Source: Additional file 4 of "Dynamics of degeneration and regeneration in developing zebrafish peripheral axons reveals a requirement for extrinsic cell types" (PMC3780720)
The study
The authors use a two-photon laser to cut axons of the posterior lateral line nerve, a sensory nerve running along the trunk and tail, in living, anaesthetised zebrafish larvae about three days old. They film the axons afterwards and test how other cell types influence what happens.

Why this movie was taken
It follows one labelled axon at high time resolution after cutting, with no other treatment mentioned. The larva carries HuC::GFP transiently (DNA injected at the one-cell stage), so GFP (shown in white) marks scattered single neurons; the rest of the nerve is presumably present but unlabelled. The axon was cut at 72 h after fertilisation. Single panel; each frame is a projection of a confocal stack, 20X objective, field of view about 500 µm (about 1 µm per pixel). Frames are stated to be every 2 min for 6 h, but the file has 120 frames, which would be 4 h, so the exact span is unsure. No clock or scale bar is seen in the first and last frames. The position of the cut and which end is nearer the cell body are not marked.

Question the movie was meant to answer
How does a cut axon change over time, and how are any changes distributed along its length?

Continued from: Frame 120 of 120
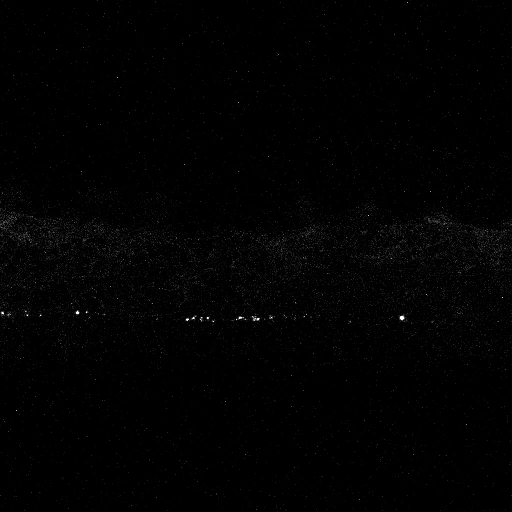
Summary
A lateral line axon depends on its cell body for survival factors. In other work, NMNAT2 runs down in cut neurites before they fail (PMC2811159); NAD+ loss and calcium-activated proteases then destroy the cytoskeleton. Here the GFP-filled axon stayed smooth and continuous through frame 29 (about 55 to 85 min, at 2 or 3 min per frame). By frames 30 to 31, about 190 µm around the side arbor had beaded and split, while about 310 µm stayed whole. The border then moved back only about 30 µm, in two small steps around frames 37 to 38 and 50 to 51, as the shaft beside it became uneven. The remaining 280 µm was continuous at frame 59 and beaded throughout at frame 60 (about 2 to 3 h). Pieces rounded up, then vanished in patches, small ones generally first, until the end (about 4 to 6 h). Unlabelled cells, such as leukocytes or Schwann cells, probably engulfed many, though ruptured fragments leaking GFP would look similar. The molecular steps were not visible.

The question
The movie answers this partly. The axon changed in three phases: a long intact period (frames 1 to 29), abrupt fragmentation, and slow, patchy loss of debris, which began in the older stretch (from about frame 42) before the rest had collapsed. Fragmentation was uneven along the length. The arbor side failed first (frames 30 to 31), the border nearly held, and the rest failed in one step (frames 59 to 60). Overall progress was therefore away from the arbor side, in bursts. Each main burst took a single step, so a fast wave cannot be separated from simultaneous failure. In mouse nerve a fragmentation wave covers at least 24 mm/h (PMC549193), which would cross this field within one step, and zebrafish trigeminal axons are described as fragmenting simultaneously along their length (PMC7957880). The cut and cell body are not in view. Companion movies that show them place the head toward what is here the later-failing side; if this larva lies the same way, the distal part failed first, but that is an inference. The delay since cutting is also unknown.

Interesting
1. One axon held a sharp border between broken and intact shaft for about 29 frames (about 1 to 1.5 h), shifting only about 30 µm in that time, although each side collapsed within a step or two. Resealed membrane or local NAD+ reserves may isolate neighbouring stretches. The pause is clear; the cause is a guess. Imaging axonal calcium with a mitochondrial marker at second-scale intervals, in many axons, would test whether borders coincide with local differences.

2. The arbor's branches were still recognisable when the adjacent shaft beaded, so terminals did not lead the collapse here. Synaptic endings may not be the weakest point. I am fairly confident for this arbor, but it is only one. Labelling terminals and hair cells across many cut axons would show whether it is general.

3. One large sphere stayed bright for about 3 h or more after collapse, while similar spheres shrank or faded within a few frames. As the largest one faded, its smaller neighbour shifted about 9 µm into its place, as if a cell were gathering both. Phagocyte access or membrane stability may decide which pieces persist. The difference is clear; the mechanism is not. Labelling macrophages, Schwann cells and skin cells, pairing GFP with an acid-resistant red protein, and depleting macrophages would separate engulfment from leakage.

